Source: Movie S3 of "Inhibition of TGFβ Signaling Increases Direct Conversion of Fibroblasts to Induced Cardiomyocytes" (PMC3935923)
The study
The authors try to turn mouse fibroblasts directly into heart-muscle-like cells by switching on five transcription factors (Hand2, Nkx2.5, Gata4, Mef2C, Tbx5) with doxycycline, and test whether small molecules acting on signalling pathways change the outcome.

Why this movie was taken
It is a live functional check of cultures made from cardiac fibroblasts of adult mice, at about day 16 after the factors were switched on. Cells carry the calcium indicator GCaMP5 under the cardiac Troponin T promoter, so signal needs promoter activity and brightens when calcium rises. The frames are greyscale, single panel: the first looks like fluorescence (probably GCaMP) and the last is transmitted light, apparently of the same field. The paper does not describe this switch, nor state whether this culture received a small molecule or vehicle. Magnification, frame interval and scale are not given; no clock or scale bar is visible in the two frames seen.

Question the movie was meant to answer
Do cells in this culture show calcium changes or movement at this stage, and if so, in which cells and with what timing?

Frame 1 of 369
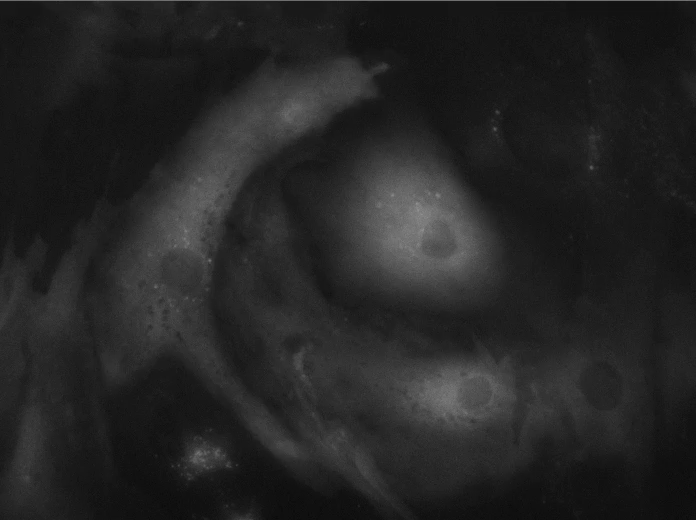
These are adult mouse cardiac fibroblasts about 16 days into forced expression of five heart transcription factors, and several have switched on the cardiac Troponin T promoter strongly enough to make GCaMP5. In a mature heart-muscle cell, depolarisation opens L-type calcium channels, the entering calcium triggers release from the sarcoplasmic reticulum through ryanodine receptors, troponin turns the rise into contraction, and SERCA and the sodium-calcium exchanger clear it. The movie tests whether the converted cells have assembled enough of this machinery to cycle calcium, and whether they also move.

The reporter fills the cytoplasm and leaves the nuclei darker, as expected for GCaMP, which is largely kept out of the nucleus. A long curved cell, a thick cell with blurred edges beside it and a flatter cell below carry the clearest signal, while neighbours are dim, so conversion is probably uneven. The cells remain broad or spindle-shaped, and no striations are visible. Small dark holes in the curved cell are probably vacuoles or lipid droplets; the granular clusters in otherwise dark cells may be autofluorescent lysosomes.

One frame cannot separate high calcium from more reporter or a thicker cell, so whether any cell is at rest or mid-transient is still open.

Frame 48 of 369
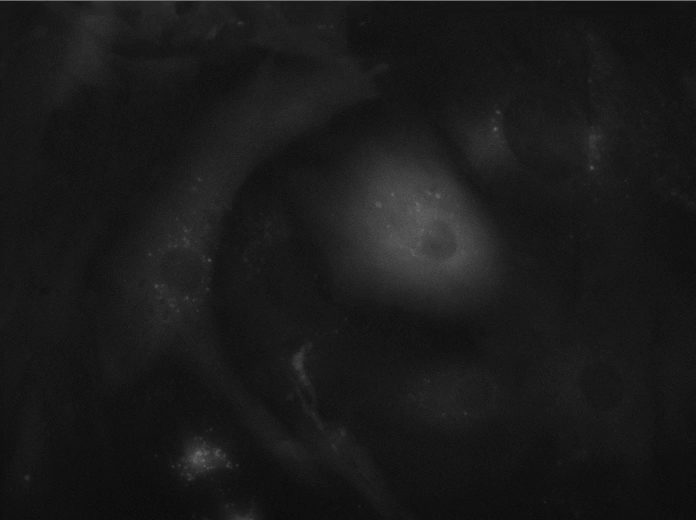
The converted cells are cycling calcium. The flat cell falls from its opening brightness almost to background and rises again near frames 15 and 30, then stays dim, so frame 1 caught it during a transient. Photobleaching cannot explain these recoveries, and the granular clusters barely change, which supports autofluorescence.

The curved cell fires faster, near frames 5, 12, 20, 28 and 35, about twice for each transient in the flat cell. Two of its peaks, at 12 and 28, come two to three frames before the flat cell's, and the faint cell beyond the flat one brightens with the flat cell. Probably the curved cell paces the others through gap junctions and the flat cell follows every second beat; two independent rhythms are possible. The curved cell only partly dims between beats because the next arrives before it has cleared its calcium. The thick cell stays high and dims slightly.

The flat cell's nucleus and the curved cell's upper arm shift by about a hundredth of a nuclear width while calcium is high and settle back by frame 48. This is probably weak contraction, though changing brightness could exaggerate it.

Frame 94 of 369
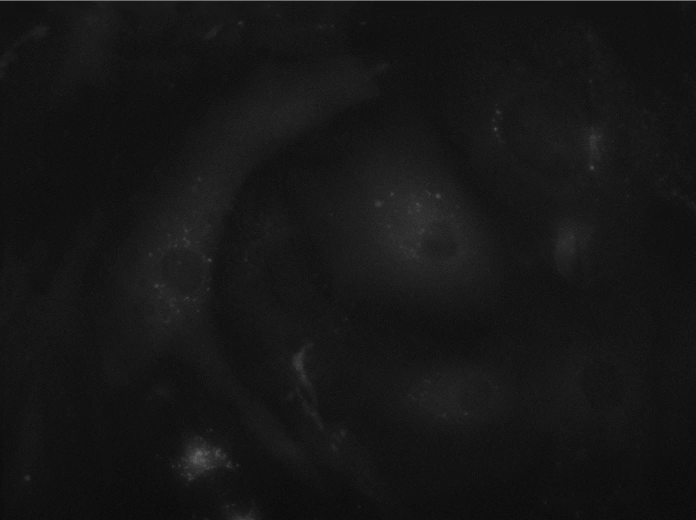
The flat and curved cells fire together once more after a pause. Both start to rise by frame 61, peak near frames 64 to 66 and are almost back to their low level by frame 76. Because no second beat follows, the curved cell can now clear its calcium fully, so its partial dimming before came from fast repetition. The shared start supports coupling or a common trigger.

The thick cell loses about half its brightness by frame 58, regains about half of that loss just after the shared transient, then sinks to a low level. Its earlier brightness therefore was probably sustained calcium, topped up by inputs it shares with its neighbours and clears slowly; bleaching may add to the fall. The faint area beside it darkens gradually from about frame 62 to 80, while a small patch on its other side brightens from about frame 65 and stays bright. Such slow changes are probably store release through IP3 receptors, as in fibroblasts, rather than action-potential-driven transients.

During the shared transient, droplets in the curved cell and the flat cell's nucleus move by about a hundredth of a nuclear width and return as calcium falls, as expected of a weak twitch.

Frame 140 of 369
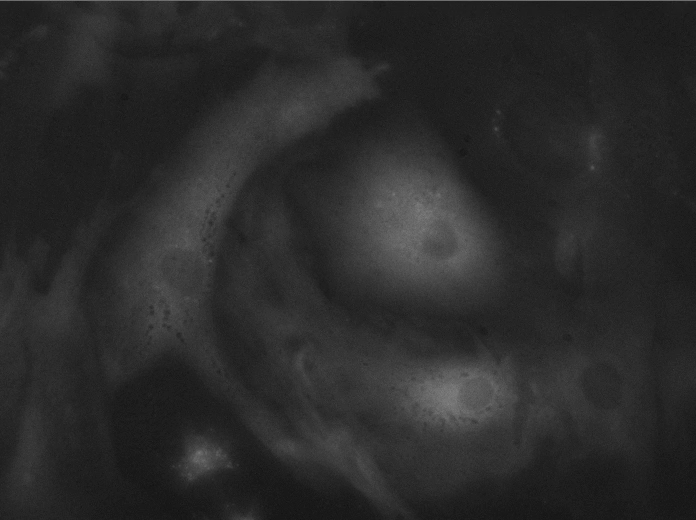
The culture enters a burst of repeated calcium transients. The curved and flat cells jump together by frame 107. The curved cell then peaks near frames 115, 120, 127 and 135, and the flat cell near 110, 122, 130 and 140, so both are beating rather than holding one long elevation. The flat cell usually peaks two to three frames after the curved one and answers some beats only weakly. Channel or store recovery in the flat cell is probably too slow to follow every beat.

The thick cell starts to rise almost with the others but needs about ten frames to reach its plateau, as if successive inputs add up faster than SERCA and the exchanger remove them. Cells at the culture's edge light up clearly later, between frames 112 and 117. This delay suggests calcium activity spreading through gap junctions or released ATP, though different latencies to a shared stimulus remain possible. The general background lift at frame 140 is not calcium.

Several neighbours I thought poorly converted evidently carry the reporter but had low calcium. The curved cell's droplets and the flat cell's nucleus shift slightly again as the burst begins, consistent with weak contraction.

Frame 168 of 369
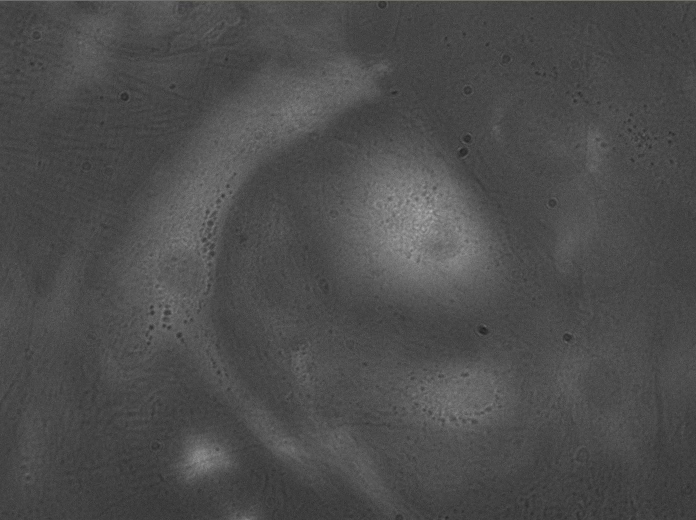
The flat and curved cells keep firing calcium transients, and the curved cell leads. It peaks near frames 145, 153 and 161. The flat cell misses the first of these and falls to its low level by frame 150, then follows the next two at 156 and 163, each time two to three frames behind. Its brightness dips between those peaks, so it is clearing calcium and refilling rather than staying loaded, and it is dim again at 168. A dropped beat followed by delayed following is what weak coupling through gap junctions would give; a flat cell that was still refractory, or whose stores had not refilled, would fail to answer the beat near 145. The cell beyond the flat one again pulses with it.

The thick cell stays high throughout, probably through slow clearance or continued release.

Transmitted light now mixes in, so only contrast between cells is reliable. It shows the dark holes as refractile bodies, supporting lipid droplets or vacuoles. The changing light makes movements as small as the earlier ones unreliable over this stretch.

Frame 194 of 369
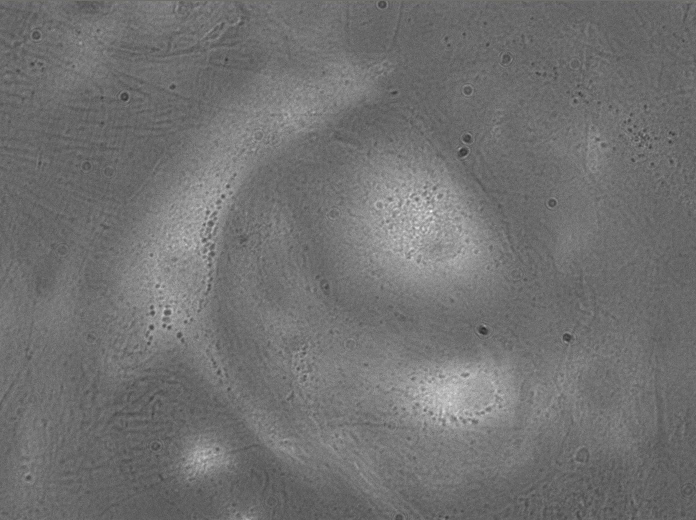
The curved and flat cells are now locked one to one, with the curved cell leading. The curved cell peaks near frames 171, 181 and 191, and the flat cell near 173, 184 and 194. The curved cell falls quickly while the flat cell is near its peak, so they can seem to take turns, but the lag stays at about two to four frames in a cycle of about ten. These differing phases rule out lamp flicker.

A steady lag supports coupling with a delay, more than two free-running oscillators, which would drift apart. Probably the curved cell excites the flat one through weak gap junctions; in heart cultures, poorly excitable cells coupled to muscle cells slow conduction (PMC5081362). A third, unlabelled pacemaker could produce the same order. Compared with frames 140 to 168, the flat cell no longer drops beats, so its recovery now keeps pace.

The thick cell remains bright with only faint ripples, consistent with calcium held up by summed inputs. Droplets around the flat cell's nucleus and along the curved cell shift back and forth by less than a hundredth of a nuclear width with the beats, so weak contraction probably accompanies them.

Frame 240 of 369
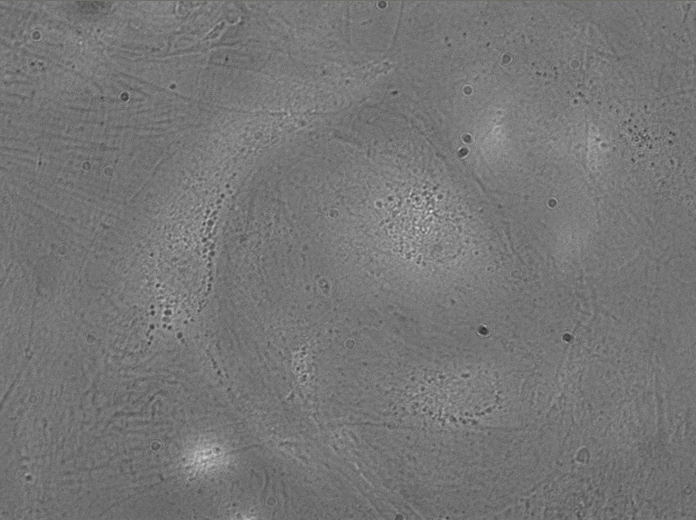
The burst of calcium activity that began near frame 107 ends here, and the cells visibly relax. The curved cell beats near frames 199 and 209, and the flat cell follows each a few frames later, the last time at 212; by 225 both have quietened, as have faint cells at the culture's edge. The autofluorescent granular cluster below the curved cell stays bright, so fading excitation cannot explain this.

The thick cell stays high through 217, then declines to its low level by about 235, after its neighbours stop. It probably sums their repeated inputs because its clearance is slow. The curved cell's upper arm and the droplets around the flat cell's nucleus sit displaced while calcium is high, then slide about a hundredth of a nuclear width to a steady resting position between frames 212 and 230. Part of the slide in the flat cell follows the thick cell's slower decline, as if the thick cell had been pulling on it. Store depletion or channel inactivation could stop the burst; a coupled pacemaker falling silent would also end it everywhere.

A patch beyond the thick cell brightens between frames 195 and 217 and stays bright through the quiet spell, probably through independent store release.

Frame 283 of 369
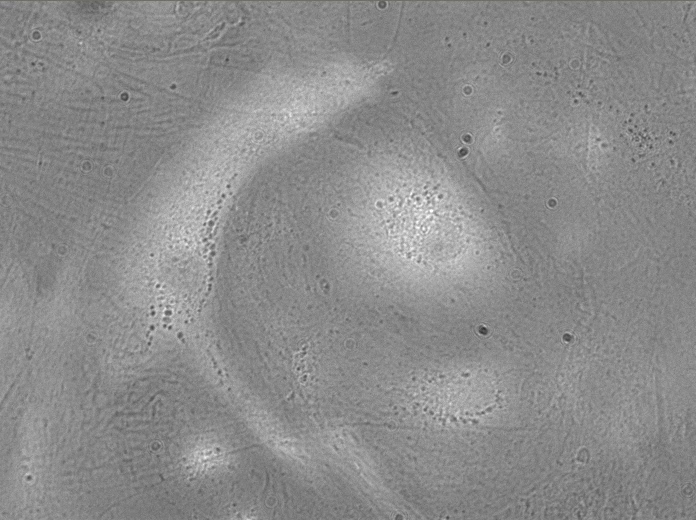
The culture restarts its calcium burst after a quiet spell, and contraction restarts with it. The cells stay low through frame 253; the curved and flat cells begin to rise at 255 and are near peak by 258 to 260. The thick cell starts within one image but climbs slowly to its plateau near 268, while cells at the culture's edge join only from about 268, as in the first burst. Repeating the order makes chance less likely. Probably the curved and flat cells are more excitable and recruit the others through gap junctions or ATP, though a shared stimulus with fixed latencies would look alike. The curved cell then beats near 266, 276 and 283, with the flat cell trailing at 268 and 278.

The droplets, still through the pause, move with calcium: those in the flat cell mainly with its own transients, those in the lower curved cell with the curved cell's, and those in the thick cell with its slow rise. The shift is only about a hundredth of a nuclear width, but granules outside the active cells barely move. The cells have therefore coupled calcium to force, weakly.

The pause was reversible, consistent with stores refilling or channels recovering. The patch beyond the thick cell dims only slightly and stays independent.

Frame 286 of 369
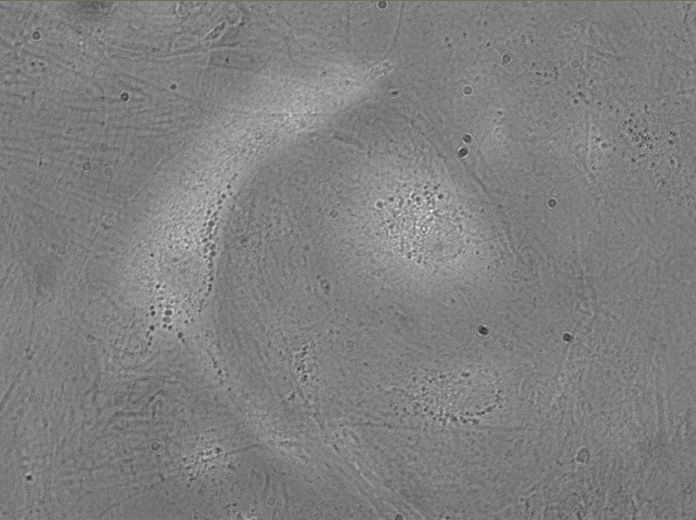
The converted cells lose GCaMP signal together over just three frames, but this isn't a culture-wide fall in calcium. The thick cell, which took almost twenty frames to decline after the last burst, drops sharply in step with the flat cell, the curved cell's tail, the strand beside it and the cells at the culture's edge. The granular cluster below the curved cell, which is autofluorescent and did not follow the calcium beats, loses about two-thirds of its glow in the same step. Cells with such different clearance would not be expected to empty at once, and autofluorescent granules cannot empty at all, so the fluorescence contribution itself is fading. The curved cell's body and the thick cell still stand out, so some reporter signal remains.

From here, dimming alone is weak evidence of calcium clearance; movement of droplets and fibres becomes the better sign of activity. Three frames are too short to follow a beat of about ten frames, so contraction or relaxation cannot be judged in this step.

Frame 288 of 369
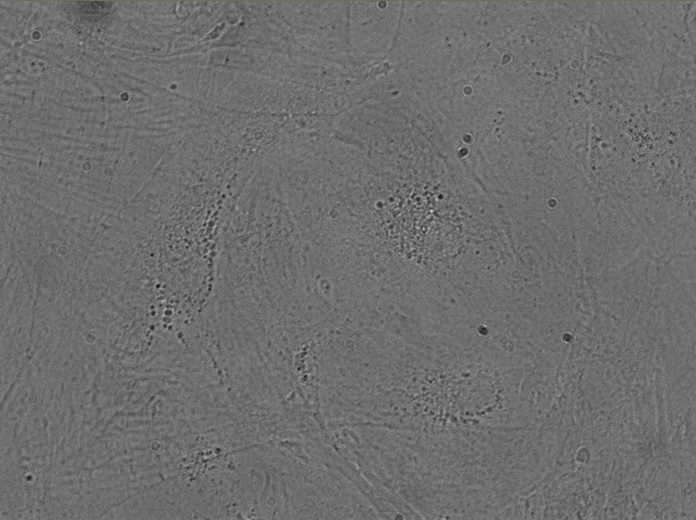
The cells' calcium state can no longer be read: the last GCaMP glow in the curved and thick cells vanishes within two frames, leaving an evenly lit transmitted-light view. This supports my reading at frame 286 that the shared dimming was loss of the fluorescence contribution, not clearance. The calcium burst may well be continuing unseen.

What remains is structure. Refractile bodies, probably lipid droplets or vacuoles, crowd around the thick cell's nucleus, partly ring the flat cell's nucleus and line the inner edge of the curved cell. Fine parallel fibres cross the neighbouring cells, probably actin stress fibres or deposited matrix, and no clear sarcomere striations are visible. The active cells thus still look fibroblast-like although they shifted with their calcium while GCaMP could be read. That fits immature or sparse sarcomeres, too fine to resolve here, pulling weakly on a fibroblast-like cell; stress fibres could also bear some of the force.

Two frames are too short to show a beat, but the droplets and fibres now give sharp landmarks for following one.

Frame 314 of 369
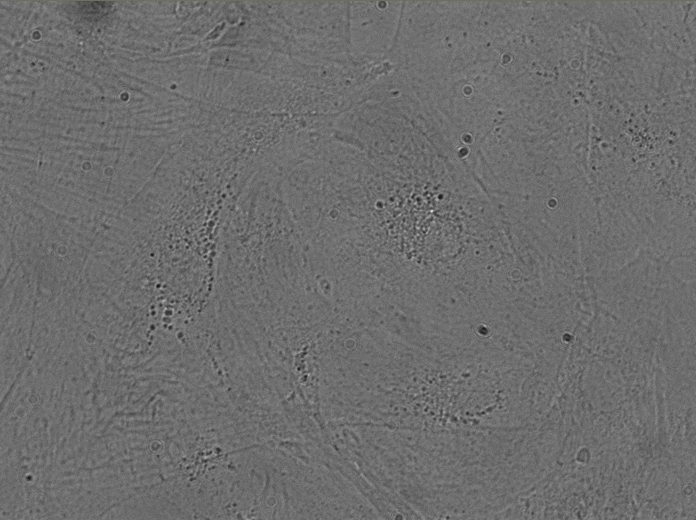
The converted cells keep beating weakly, although their calcium can no longer be seen. The droplets around the flat cell's nucleus and the curved cell's upper arm are displaced near frame 288, again near 296 to 299 and again near 309 to 312, and they slip back in between. Each movement covers less than a hundredth of a nuclear width, too small to catch the eye. It is confined to the active cells and the tissue between and around them, while granules and fibres farther away barely move, so stage drift or focus cannot explain it.

The intervals of about ten to thirteen frames are close to the earlier calcium cycle, which suggests that the same burst is still running unseen. The upper curved arm moves toward the thick and flat cells, and the area between is pulled along, as expected when cells shorten against their attachments. The force is probably small because sarcomeres are few or poorly aligned, or because the dish holds the cells firmly. Unlabelled neighbours seem to be dragged rather than to beat themselves.

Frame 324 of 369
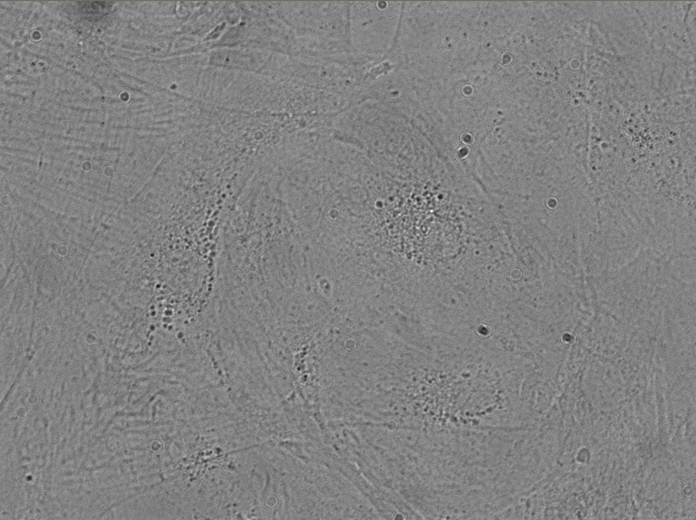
The converted cells relax over most of this interval. After the beat near frame 312, the droplets around the flat cell's nucleus, the curved cell's upper arm and the tissue between slide back, reaching their most relaxed position so far in the transmitted-light view at about frame 322; by 324 they are starting to move again. The longer gap, compared with ten to thirteen frames before, lets the cells lengthen further than between earlier beats. Probably a calcium transient was skipped or delayed, which fits the dropped beats seen in the flat cell earlier, but calcium itself is unseen here.

The deeper relaxation suggests that beats close together do not allow full lengthening, just as the curved cell's calcium did not fully clear between its fast transients. Slow clearance in the thick cell, which stayed loaded through the bursts, could add a steady pull. Dark cells lighten equally with the rest, so the brighter view is illumination rather than a calcium rise. The movement is again below a hundredth of a nuclear width.

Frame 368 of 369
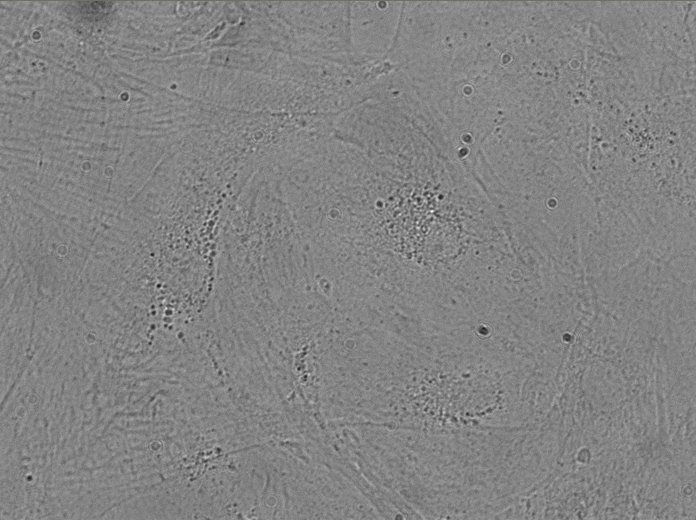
The converted cells contract three more times and then relax for the rest of the movie. The curved cell's upper arm and the flat cell's droplets are displaced near frames 327, 337 and 347, an interval of about ten frames that matches the earlier calcium cycle. From about frame 352 they slide back, and by 368 they reach the most relaxed position of the transmitted-light view, with no further beat. This resembles the end of the previous burst, when the curved and flat cells fell silent and the tissue lengthened gradually, so a second burst has probably ended. The thick cell's slow clearance of calcium would explain why relaxation takes more than ten frames; calcium itself is unseen.

Each beat moves the landmarks by less than a hundredth of a nuclear width. The motion is centred on the thick, flat and curved cells, which appear to shorten slightly, while the granular neighbour stays still; small round bodies beyond the flat cell only drift slowly. The cells therefore couple excitation to weak shortening even without visible striations. Whether sarcomeres alone make this force, or stress fibres contribute, the movie cannot tell.

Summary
Adult cardiac fibroblasts carrying five heart factors have switched on the Troponin T promoter in several cells. GCaMP5 shows these cells raising and clearing calcium repeatedly, and the cells make very small movements in step. At first the curved cell fires about every seven or eight frames and the flat cell about every fifteen. After a pause and one shared transient near frame 64, a burst starts at 107. In it the flat cell comes to follow the curved one beat for beat, two to four frames behind, about every ten frames. Cells at the edge join by 117. The thick cell fills over about ten frames, stays high, and clears only after the others stop near 217 to 225. A second burst begins by 258 in a similar order.

Probably the curved cell excites the others through gap junctions, though ATP or an unseen pacemaker could contribute. The transients could use calcium channels, ryanodine receptors or IP3 receptors; the movie cannot separate these. The granular, probably autofluorescent cluster below the curved cell is a useful control: it ignores the calcium beats and fades at 286–288, so fluorescence was lost there, not calcium.

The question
The movie answers yes to both parts. Calcium changes are clear: the curved cell cycles most often, the flat cell follows, the thick cell sums its inputs, and edge cells join the bursts. Relative timing is readable, but real rates are not, because the frame interval is unknown.

Movement is real but tiny, about a hundredth of a nuclear width. Landmarks shift during transients, rest during the pause from about 230 to 253, and move again from 258. Without fluorescence they still move near 288, 296–299, 309–312, 327, 337 and 347, then relax until the end. Landmarks outside the active area barely move. During 188–284, displacement in the flat, curved and thick cells each follows that cell's own calcium. By the same measure the paper's movie of beating cells made from embryonic fibroblasts moves several times more, although magnification may differ. Beating from adult fibroblasts is rare in other work, below 0.1% in earlier protocols (PMC4579788). Without an uninduced control, this movie cannot show that the factors caused the activity.

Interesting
First, the flat cell moves from answering some of the curved cell's beats to answering every one with a steady lag. This suggests a pacemaker-like cell driving a weakly coupled follower. I am fairly confident of the order, less of the cause, and sampling only every two or three frames blurs the lag. Blocking gap junctions with carbenoxolone, ablating the curved cell, or paired patch recording would test it.

Second, the thick cell holds calcium high and the local tissue stays slightly shortened until it clears. Slow SERCA or exchanger activity could give such a steady pull on top of the beats. I am moderately confident of the link in time, since movement of attached neighbours mixes in. Traction-force imaging with simultaneous calcium, before and after inhibiting SERCA, would test it.

Third, shortening occurs in cells without visible striations. Sparse sarcomeres or calcium-activated stress fibres could produce it. Blocking cardiac myosin with mavacamten, compared with inhibiting Rho kinase, then staining the same cells for α-actinin, would separate these. I have low confidence in either yet.

